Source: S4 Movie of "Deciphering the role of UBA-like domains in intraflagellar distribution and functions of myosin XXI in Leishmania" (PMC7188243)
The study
The authors express GFP-tagged full-length or truncated myosin XXI (Myo21) in Leishmania donovani promastigotes, the flagellated insect-stage form, which also keep their own Myo21. They test what two UBA-like domains in the tail do for the protein's location, cell shape, flagellum, swimming, vesicle transport and division.

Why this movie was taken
It is part of the motility assay. The file has no descriptive caption; from the order in which the text cites S3 and S4 Movies, it most likely shows live cells expressing Myo21ΔUBA2-GFP (amino acids 1-1011, lacking only the second UBA-like domain). Single greyscale panel, apparently transmitted light; no GFP signal is displayed. Nikon Eclipse Ni-E microscope, 40X objective. The methods describe 30 s time-lapse movies for path tracking and 100 frames per second video for swimming analysis; which applies here is not stated. No clock or scale bar is visible in the first and last frames.

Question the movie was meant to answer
How do promastigotes expressing this truncated Myo21 swim, and how fast, compared with cells expressing full-length Myo21-GFP?

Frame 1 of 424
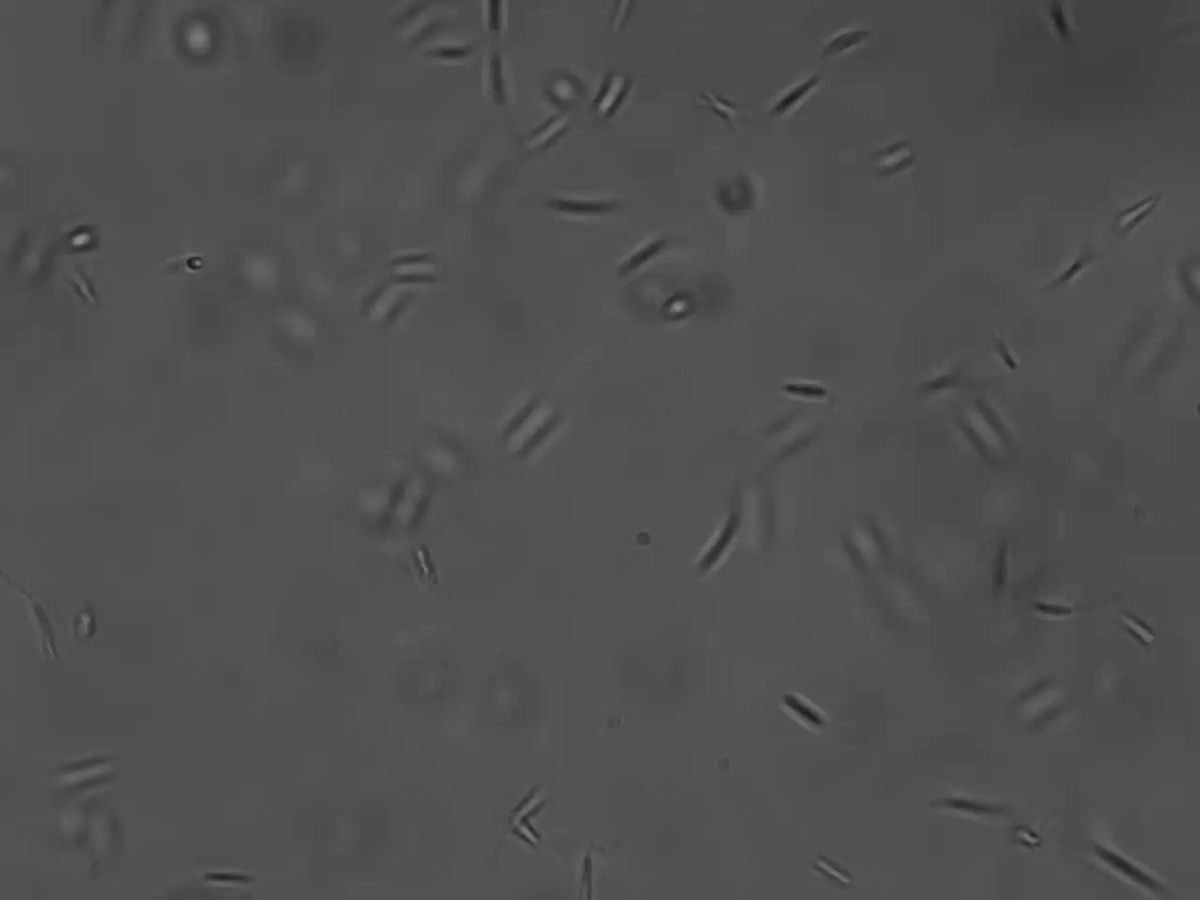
Leishmania promastigotes are spindle-shaped swimmers. A subpellicular microtubule corset holds the body's shape, and one flagellum, with a 9+2 axoneme and a paraflagellar rod, emerges from the anterior flagellar pocket. In promastigotes generally, axonemal dynein drives waves from tip to base that pull the cell forward flagellum first, while asymmetric base-to-tip strokes turn it. Myo21 does not power this beat. It is an actin-based motor, and earlier depletion work ties it to flagellar assembly and membrane traffic near the pocket. Losing UBA2 could therefore alter swimming indirectly, through flagellar length or composition, or by the truncated protein interfering with the native Myo21 these cells retain.

The population here is dispersed through the depth of the medium, as expected of cells in free suspension: dozens of mostly slender bodies point in all directions, some sharp and others blurred into paired lines by defocus. Most keep the elongated promastigote form, so gross shape is not lost. A few round profiles could be rounded cells or spindles seen end-on. Thin flagella extend from a few in-focus cells, but their apparent absence elsewhere may only reflect low contrast. One still cannot separate swimming from drifting, so motility remains open.

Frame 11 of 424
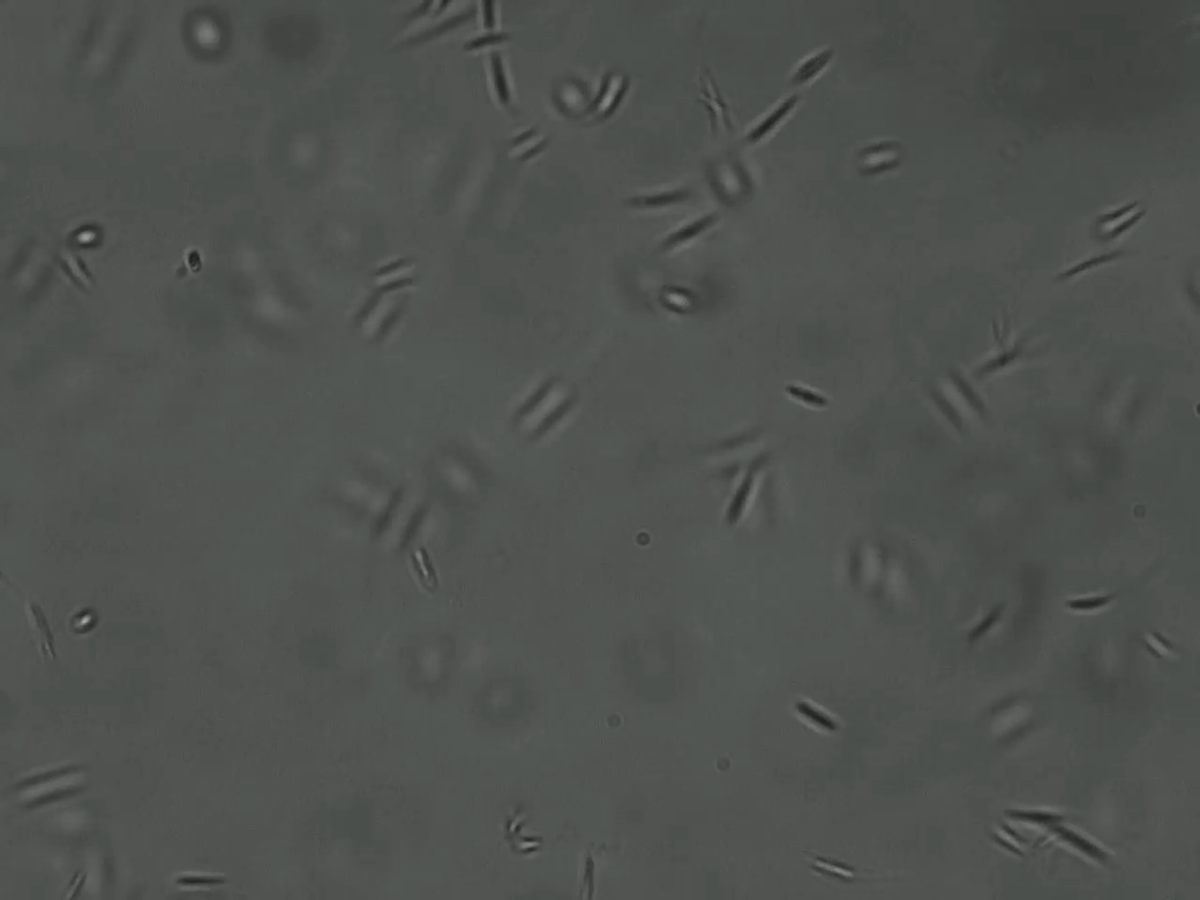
Many of these promastigotes are swimming, which settles the question the first frame left open. Over one image step, several slender cells advance roughly along their own long axes, some by half to one body length, and neighbours go in different, even opposite, directions. A shared current would carry them all the same way, so their own flagella are probably propelling them, although the beat itself is not resolved. Cells that keep the truncated Myo21 can therefore still generate thrust; whether it is weaker than with full-length protein cannot be judged yet.

The response is uneven. Some bodies mainly reorient, including one in the crowded area that swings its axis while moving, and others barely shift, such as the cell with a long visible flagellum at the edge. That one may be pausing, adhering or beating weakly.

All cells then hold still together, which almost certainly reflects repeated images, not a synchronized stop, so frame number cannot give speed.

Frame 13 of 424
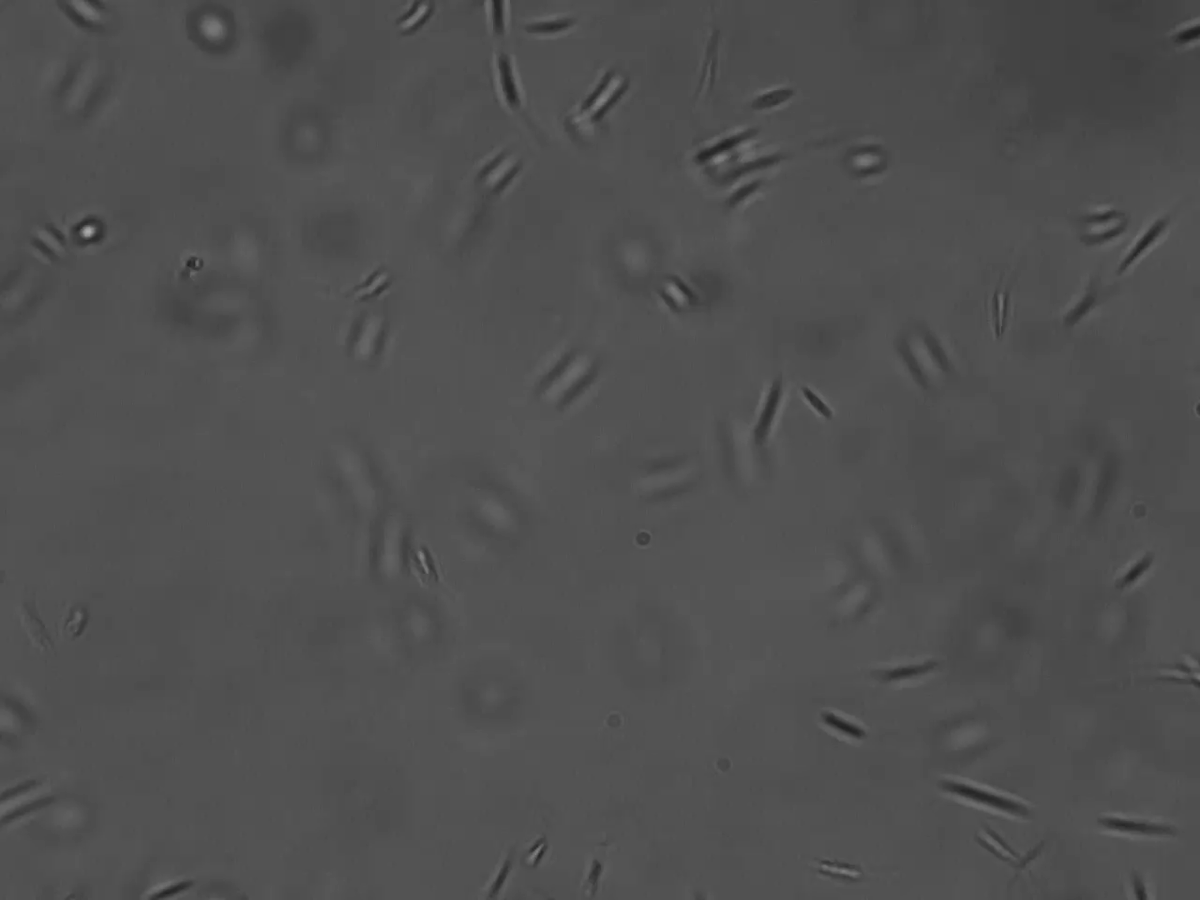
These promastigotes keep running on fairly straight paths, and there is now direct evidence for flagellum-first swimming. Two cells among the well-focused swimmers have a faint flagellum at one end and advance toward that end. This fits forward tip-to-base beating, although the waves themselves are unresolved, so the truncated Myo21 has not abolished this mode.

Two crossing spindles slide past each other in opposite directions along their own axes and separate. In the crowded group, several bodies converge from opposing sides until they overlap; this may be passing at different depths, with no sign of attachment.

Output still differs between cells. One short cell mostly turns on the spot, probably through an asymmetric or weak beat, while the cell with the long visible flagellum again barely moves.

Several unrelated swimmers advance roughly half as far in the second image step as in the first. Uneven image timing explains this better than simultaneous slowing, so speed remains uncalibrated.

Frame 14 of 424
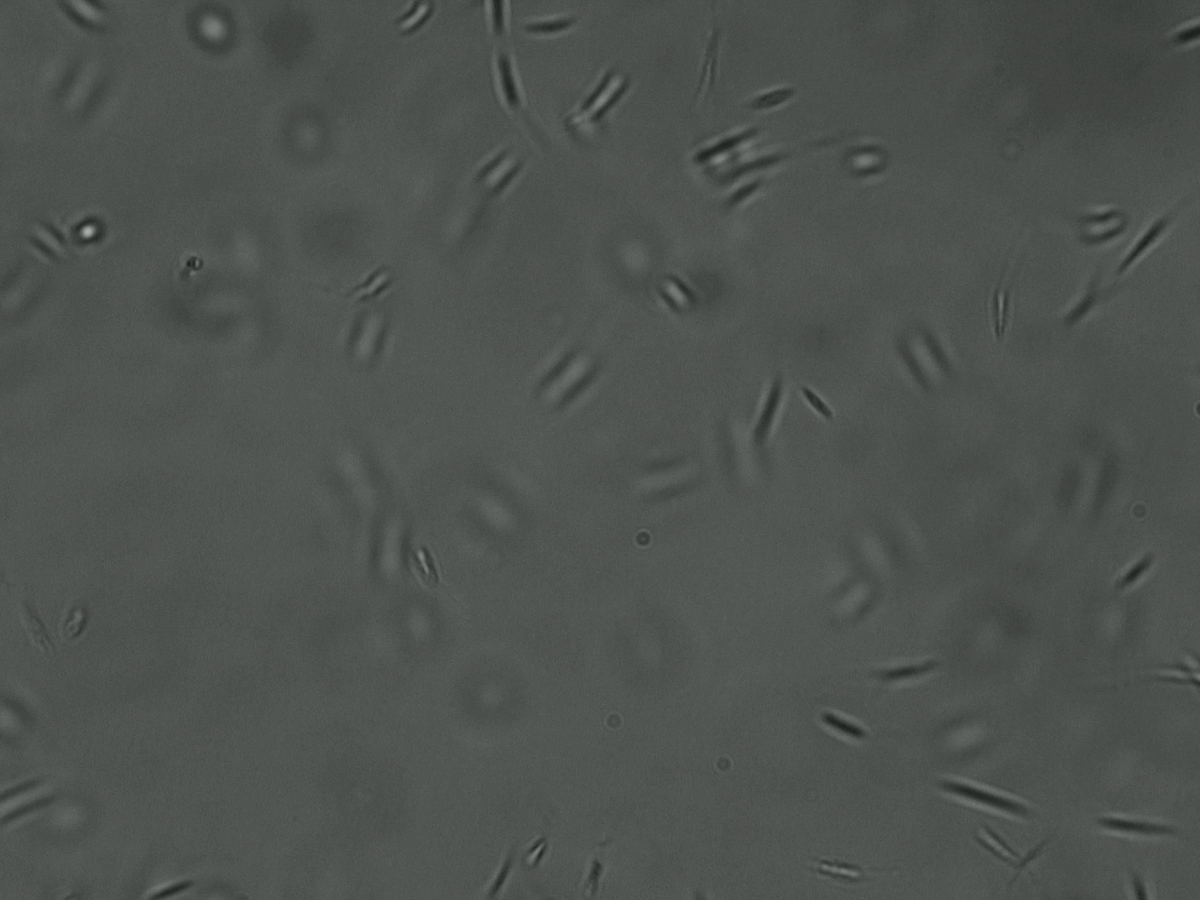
The promastigotes show no detectable swimming or turning over this step: fast swimmers, slow cells and out-of-focus bodies all keep their positions and orientations. Free-swimming cells have no known way to stop together like this, and even unpowered cells would drift or jitter over a long enough gap. This is therefore almost certainly the same moment shown again, and it says nothing about a pause in beating or an effect of losing UBA2.

The flagella are slightly easier to see because the image is less compressed. One slender cell near the paired swimmers has a long, thin flagellum continuing from its tapered end, and another beside the blurred bodies has a fine one trailing off its tip. This supports the earlier caution that cells seemingly without flagella may simply have ones too faint to see. Flagellar length and beat form still cannot be compared with full-length Myo21 cells.

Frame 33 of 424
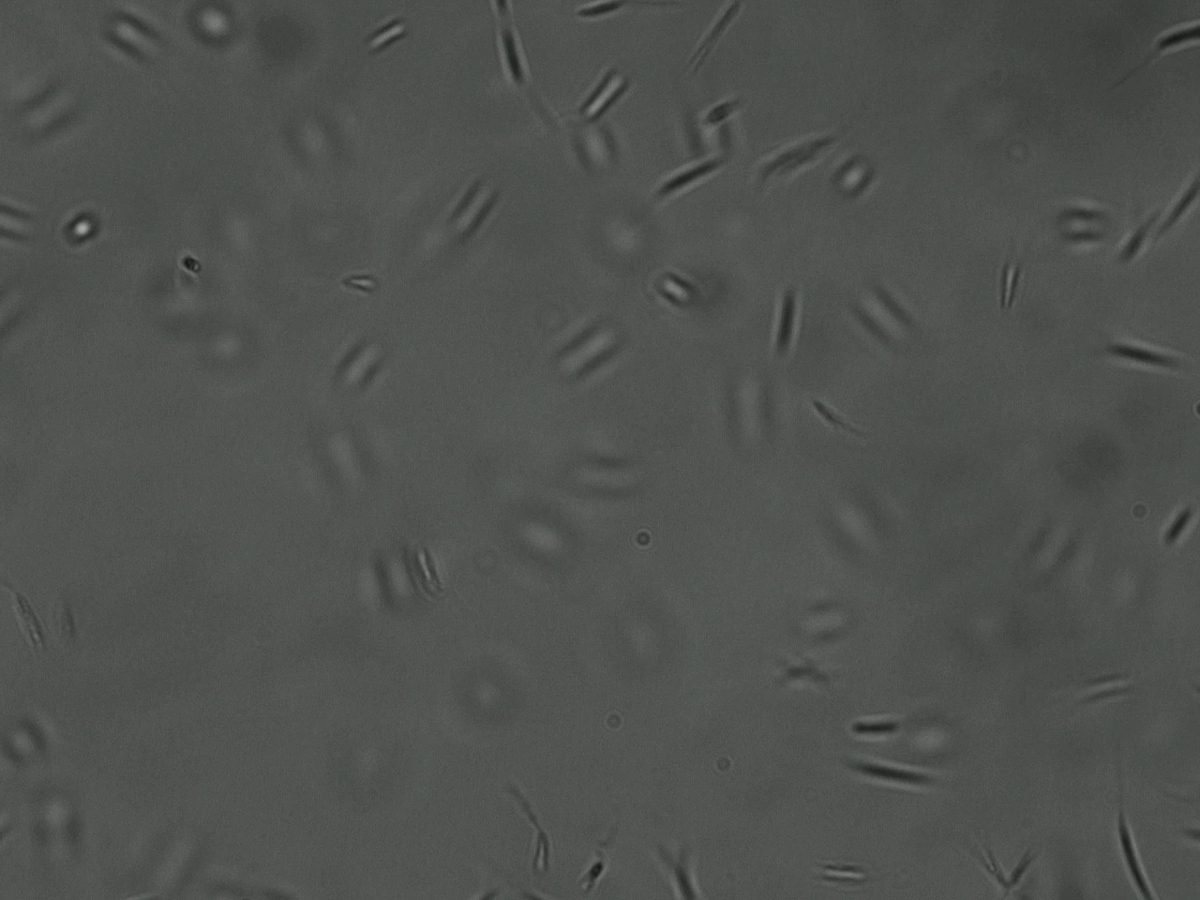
The crowded promastigotes disperse. Bodies that had overlapped now lie more than a body length apart, supporting the idea that they were passing or briefly touching rather than firmly attached.

Flagellum-first swimming continues: one spindle moves toward the flagellum visible at its leading end, another enters with its flagellum ahead, and a short cell creeps toward a flagellum that has just become visible. A long spindle advances about one body length along its axis, while the small cell with a fine flagellum swings from oblique to nearly crosswise almost on the spot. Together these fit propulsive and turning modes of beating, though waves remain unresolved and the effect of truncated Myo21 is still unknown.

Two slender bodies at the lower edge barely travel and form a V. Fine lines, probably flagella, extend beyond the point where they meet. Daughters joined posteriorly would instead carry their flagella at the outer ends, so these are more likely separate cells crossing, although late cytokinesis is not excluded.

Most fast swimmers cover more ground in the second image step, again suggesting uneven timing.

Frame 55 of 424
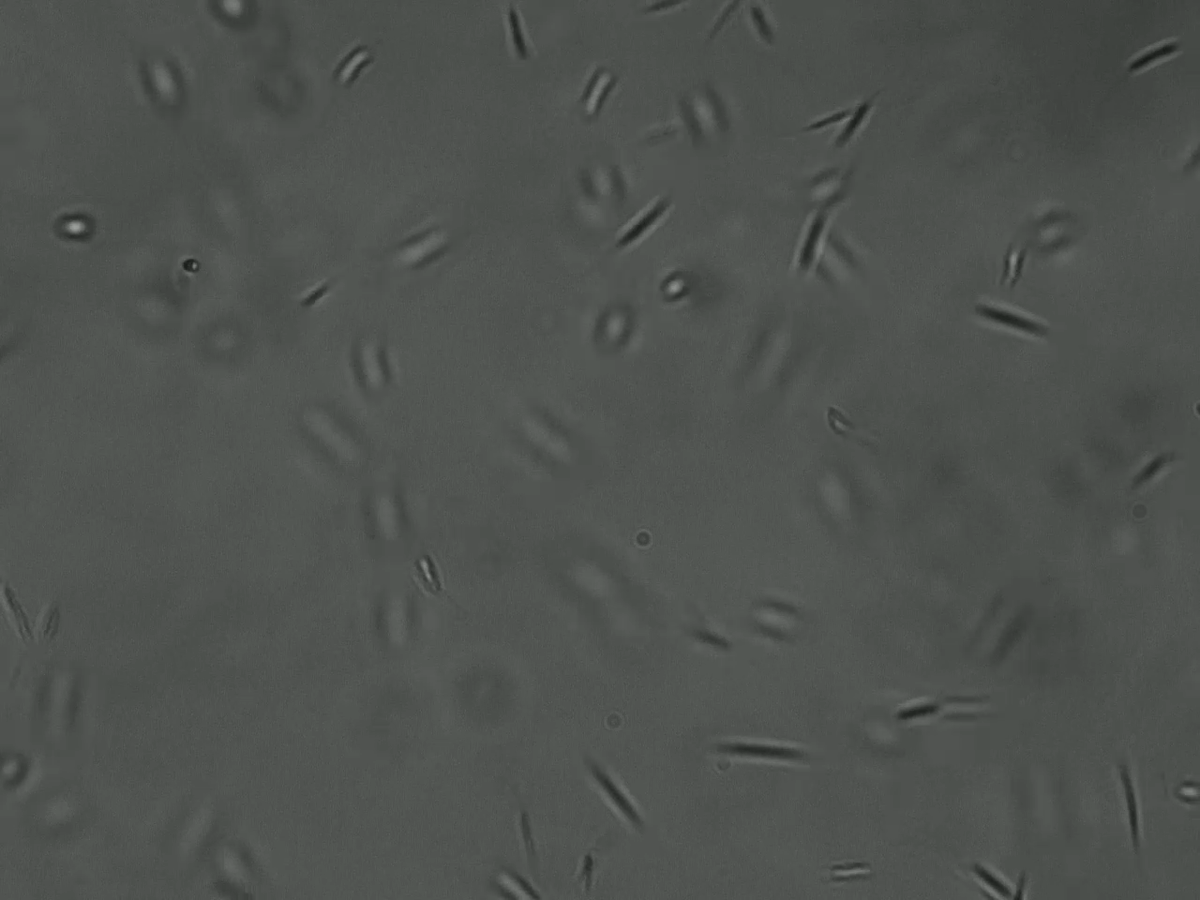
The promastigotes keep propelling themselves in this interval while also turning out of the focal plane. The long spindle advances somewhat more than its own length, and the cell that entered flagellum first covers a similar distance along its axis. Another slender cell moves more slowly toward its long visible flagellum. These repeated flagellum-first runs fit sustained tip-to-base beating despite the truncated Myo21, though the waves remain unresolved.

One small cell foreshortens almost to a dot, then reappears as an oblique spindle, so it probably pitched through an end-on view. This supports the earlier caution that some round profiles are tilted spindles.

Two bodies in the upper crowd open into a V, then one slides past the other toward its own flagellum. They are probably separate cells crossing. At the lower edge a thicker spindle swims in behind its own flagellum and probably takes over one arm of the V, so that V is not one stable pair. On the side edge two slow cells that began apart bring their ends together into another V, as meeting cells would; dividing cells would start joined. Several flagellated cells still barely travel, so output remains uneven.

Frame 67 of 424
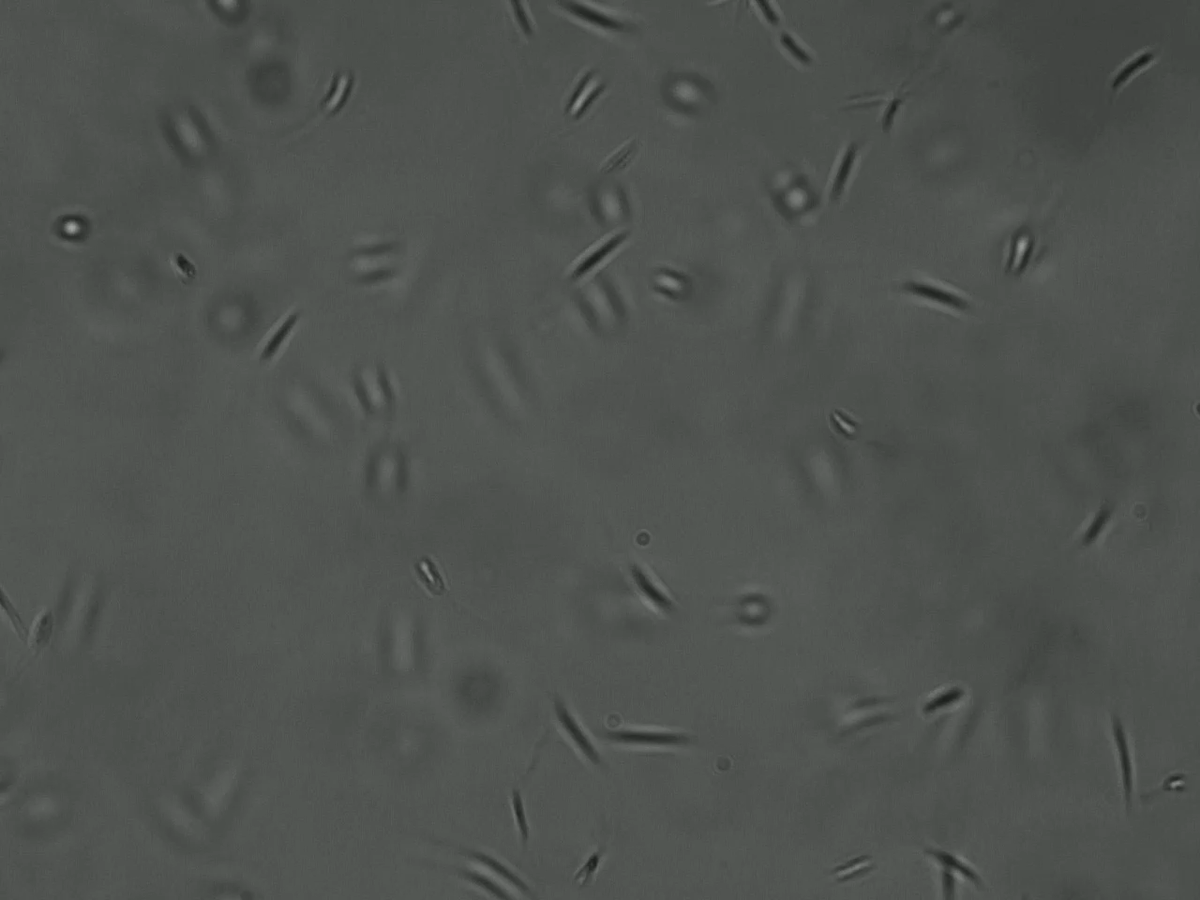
The promastigotes keep swimming along their long axes, so thrust persists across successive intervals in cells making truncated Myo21. The long lower spindle travels slightly more than its own length, while several other slender cells cover roughly one. A smaller cell near the top shifts toward its newly visible flagellum, again fitting tip-to-base beating, although no waves are resolved.

Many cells also tilt as they swim. One round central profile opens into a short spindle, while a blurred two-line body becomes a ring; another round profile at the edge now shows a flagellum. This strengthens the view that many round profiles are foreshortened promastigotes rather than rounded cells.

Two bodies overlapping lengthwise slide through each other and separate, probably at different depths. In contrast, several short flagellated cells hardly travel, so a visible flagellum does not guarantee effective thrust; weak beating or adhesion could explain this. The side-edge pair still touches, but the shorter cell's flagellum emerges at the end nearest its neighbour. Daughters joined posteriorly would have it at the far end, so this is probably contact between two cells. At the lower edge the thicker spindle swims off, breaking up the V there.

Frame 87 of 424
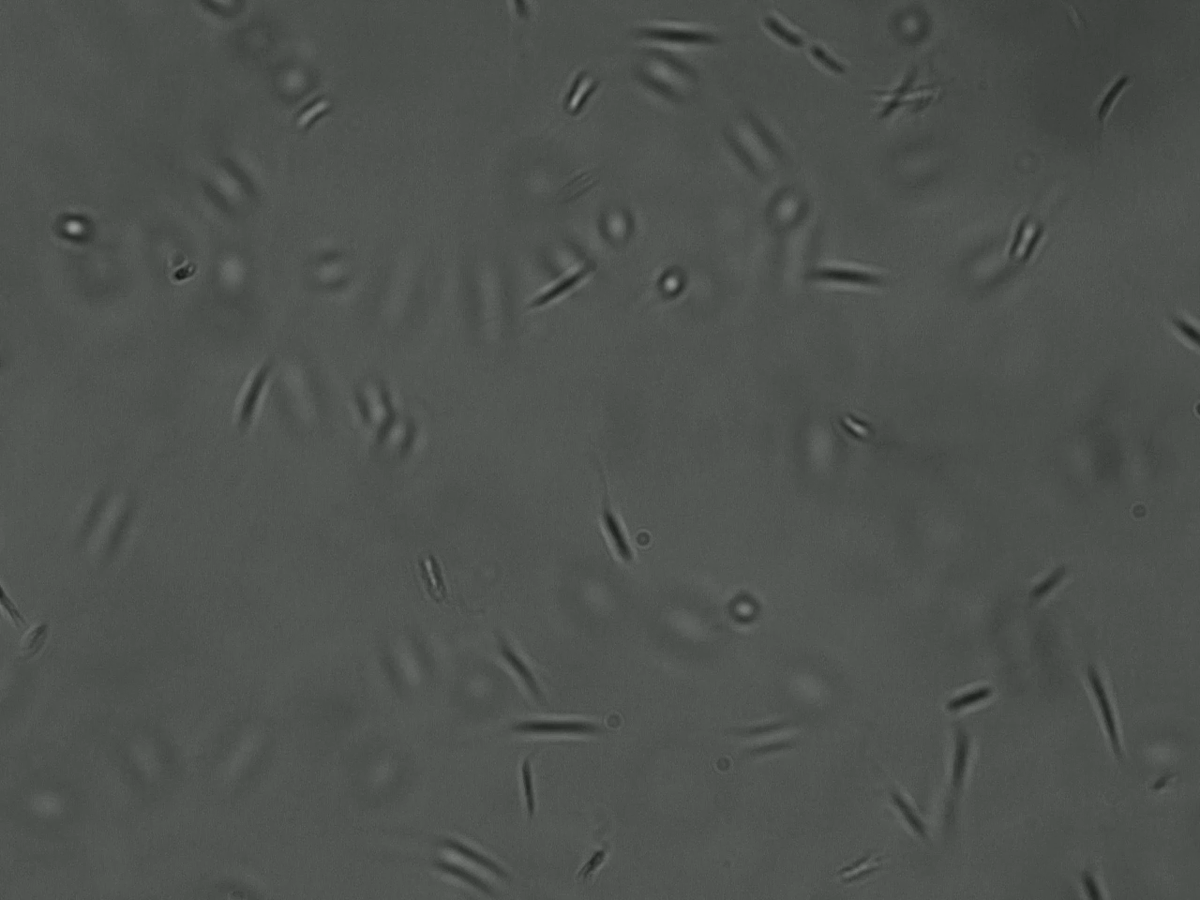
The promastigotes keep swimming, and one central cell gives the clearest flagellum-first run so far. Its long flagellum comes into focus ahead of the body, and the cell advances just over one body length toward it while its axis turns steeper, so the path curves. Sustained tip-to-base beating with slight asymmetry would explain this, though waves remain unresolved.

Two spindles in the lower centre briefly meet as a V and then separate, and another V-shaped pair at the lower edge opens into two independent cells. A V therefore often means crossing or brief contact; the slow pair at the side edge remains close, but with one flagellum arising beside the contact it is unlikely to be dividing. A better candidate for late cytokinesis is near the top: two short bodies, lined up end to end, shift and rotate together with nearly constant spacing. They may be daughters joined posteriorly, but chance alignment is possible.

Several small flagellated cells still pivot with little travel, so propulsion remains uneven; the truncated protein cannot be blamed without the full-length comparison.

